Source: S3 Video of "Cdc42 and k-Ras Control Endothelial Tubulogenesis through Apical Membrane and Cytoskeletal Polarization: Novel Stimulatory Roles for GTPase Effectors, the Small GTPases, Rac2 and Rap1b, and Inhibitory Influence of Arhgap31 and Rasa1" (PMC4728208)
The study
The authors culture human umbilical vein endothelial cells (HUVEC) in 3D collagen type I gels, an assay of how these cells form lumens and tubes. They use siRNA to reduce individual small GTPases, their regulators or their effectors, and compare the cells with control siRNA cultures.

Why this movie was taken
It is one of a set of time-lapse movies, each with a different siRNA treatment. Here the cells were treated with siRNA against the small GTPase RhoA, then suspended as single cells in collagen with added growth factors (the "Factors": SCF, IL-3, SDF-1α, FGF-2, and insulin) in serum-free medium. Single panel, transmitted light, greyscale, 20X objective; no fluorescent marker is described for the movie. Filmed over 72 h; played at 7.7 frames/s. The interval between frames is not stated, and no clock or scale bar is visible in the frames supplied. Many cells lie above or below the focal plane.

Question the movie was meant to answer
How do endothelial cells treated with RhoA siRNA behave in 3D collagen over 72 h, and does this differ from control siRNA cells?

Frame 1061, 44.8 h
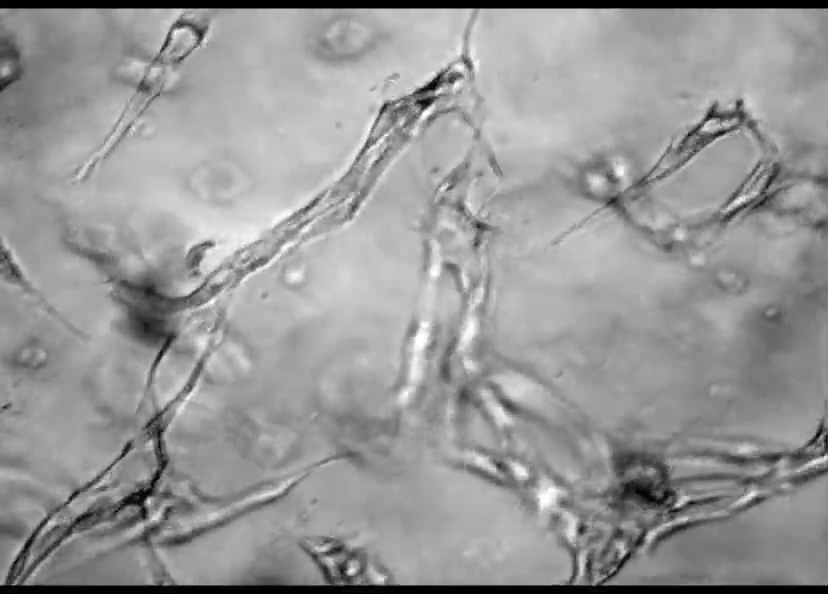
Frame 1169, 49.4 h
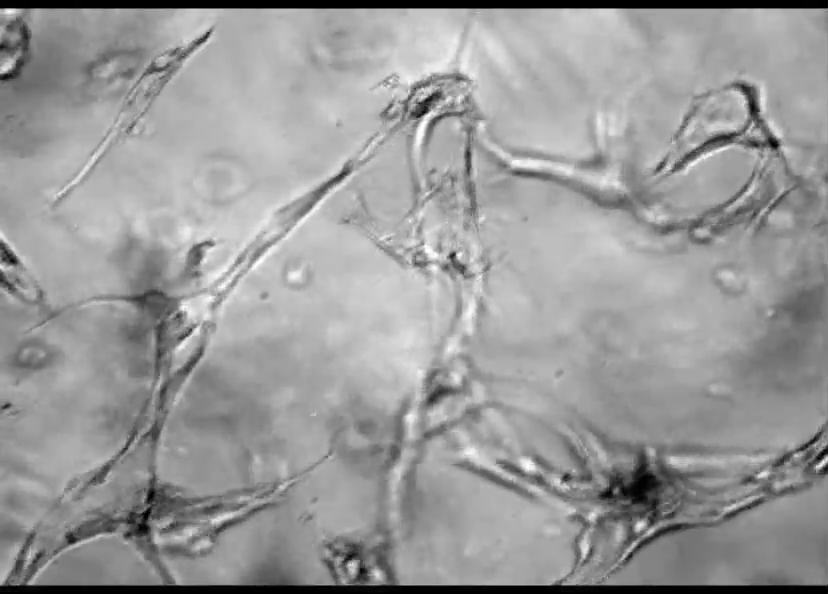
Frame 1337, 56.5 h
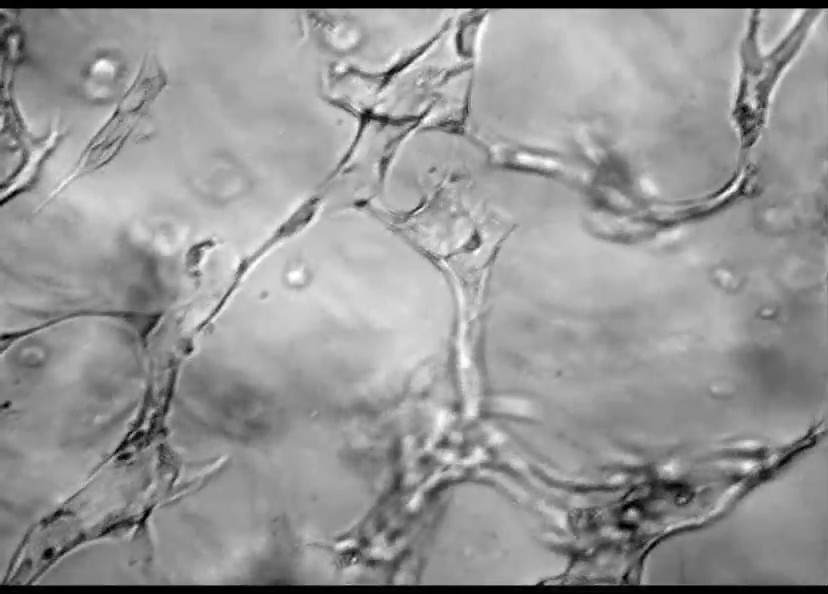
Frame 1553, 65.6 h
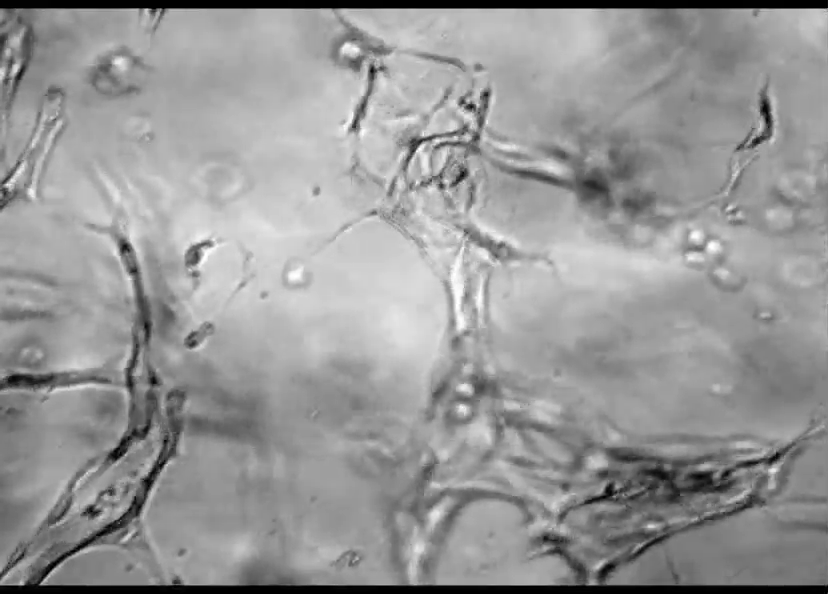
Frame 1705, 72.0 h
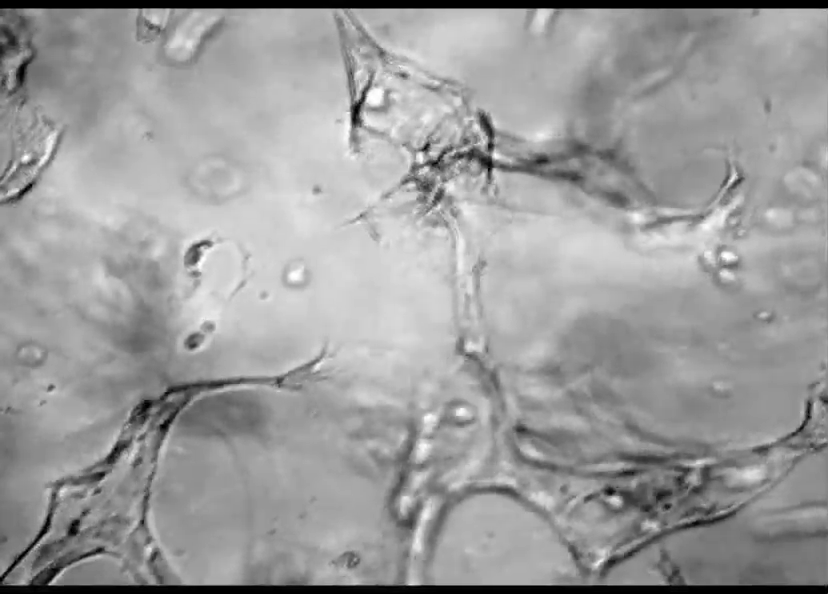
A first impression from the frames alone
A cell from the left edge may cross the trunk's end and leave on the far side, instead of the trunk sprouting a new limb. Frames: the strand from the left edge meets the trunk at 63.8 h. At 65.8 h a short spike appears on the opposite side, level with that strand. At 67.9 h the left strand has thinned and the right process is longer, and the two are nearly collinear, giving a cross shape. By 69.9 h the left arm is gone and the right arm is thick, and by 72 h it is long and forked. Inference: one cell may have moved through the junction in a straight line, with rear withdrawal matching front growth. My note 20 read this as the trunk switching branches. Cells passing through a cord junction would be a different remodelling mode from sprouting.

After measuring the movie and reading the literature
Cell enters a cord junction; exit unproven
In one event in a gel of blood-vessel cells, an elongated cell appears to crawl head-first into the end of a multicellular cord and pull in its tail while a new arm grows straight out of the other side, but the movie cannot show that the new arm is the same cell.

The test this claim most needs, following one labelled cell through the junction, cannot be run on an unlabelled movie. What follows is one event.

The event is real. Near the end of the RhoA siRNA movie a rounded body at the left edge elongates and reaches the free end of the lower-left cord at about 63.2-63.5 h. Its front crosses x=30 to 100 px between frames 1474 and 1495; later its rear leaves in the same direction, passing x=15 at frame 1582 and x=100 at 1609. The contrast kymograph shows a diagonal edge running into the trunk. The left arm thus empties into the junction and does not retreat to the edge. Debris drift is below a pixel and no kept frames repeat.

Full sampling changes the story in three ways. First, right-side activity begins as a ruffle on the trunk wall at 64.5-65.3 h, which retracts before a spike level with the left strand grows from a dark wedge. The spike precedes the left rear's movement. Second, a thinner strand follows along the residual fibre and snaps in by 69.7 h; whether it is a second cell is unresolved. Third, the trunk's upper arm collapses into the same junction, from about 4040 to 100 px of textured area between frames 1573 and 1690, while the right arm rises from about 510 to 3360.

Several measurements go against simple transit. The wedge touches the lower end of the upper arm's wall, and the trunk's wall later bends into the new arm. Left and right areas do not mirror each other: both rise at 1618-1636, and the right arm falls slightly as the second strand snaps in. No continuous streak crosses the junction, and optical flow failed its positive check. I put movement of the left strand into the junction at about 90%, and its being the main source of the right arm at about a third.

A related event occurs under control siRNA. In S14 a strand grows to a node, and from about frame 1400 the signal extends past the node wall as a rod lying across the web, without a clear exit. Insertion was thus seen in 1 of 5 other movies and a proven crossing in none; four gave no clear case at coarse sampling. No RhoA effect can be claimed.

The passages and Fig 1 read in the source paper do not describe it. Migration of endothelial cells from a disappearing arm into a neighbouring vessel is established (PMC4401640), as is cell mixing within sprouts (PMC6594931). Only the collinear exit would be new.

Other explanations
1. The trunk switches its leading branch: the upper-arm or trunk cell redirects to the right (about 45% as main source). For: the wedge at the spike's root sits at the lower end of the upper arm's right wall at 1549-1552; the upper arm shrinks from about 4040 to 100 px between 1573 and 1690, its tip retracting into the junction at about 1590-1655; by 1621-1651 the trunk's right wall bends continuously into the right arm. Against: it does not by itself explain why the arm is level with the incoming strand, and the upper-arm cell is not labelled either.
2. Shared growth or fusion: left cell, upper arm and trunk all contribute (about 15%). Area budgets allow any combination.
3. Overlap at different depths, without joining (about 7%). The trunk outline changes on contact and the rear is drawn up to the trunk wall, but one focal plane cannot exclude it.
4. Left arm withdraws to the edge: contradicted.
5. Drift, focus jump or splice: not supported.
6. A RhoA-specific effect: not supported; with 1 RhoA movie and a related insertion in control S14 no effect of siRNA can be claimed.

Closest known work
PMC4401640 (opened), the nearest: endothelial cells migrate out of a regressing segment and integrate into neighbouring vessel segments, in mouse retina and zebrafish. Same: an arm empties by directed migration into the adjoining vessel. Differs: in vivo, labelled cells, flow; no straight crossing into a new opposite arm in the passages read.
PMC6594931 (opened): tracked nuclei in aortic-explant sprouts show cell mixing, overtaking and U-turns. Same: cells move past one another in a branch. Differs: along one branch, with nuclear tracking.
PMC3795766 (abstract only): a new sprout joins a tube, a Y-shape forms, cells rearrange, one branch detaches. Differs: zebrafish eye, blood flow changes.
PMC4728208 is the source paper (passages read).
Left as new: only the possible collinear exit on the far side, which is unproven.

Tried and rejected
Dense optical-flow tracing gave no flux from the left, upper arm or trunk into the right arm, which goes against every source equally; it also failed its positive check (96% of seeds on the visibly moving second strand stayed put), so it is not evidence either way. A dark-pixel mass measure was swamped by an out-of-focus dark patch under the right arm. The mean-intensity path kymograph shows no continuous streak through the junction but missed the bowed strand. Local-contrast kymographs worked. Automatic tip and rear positions in a check saturated at the box edges and were not used.

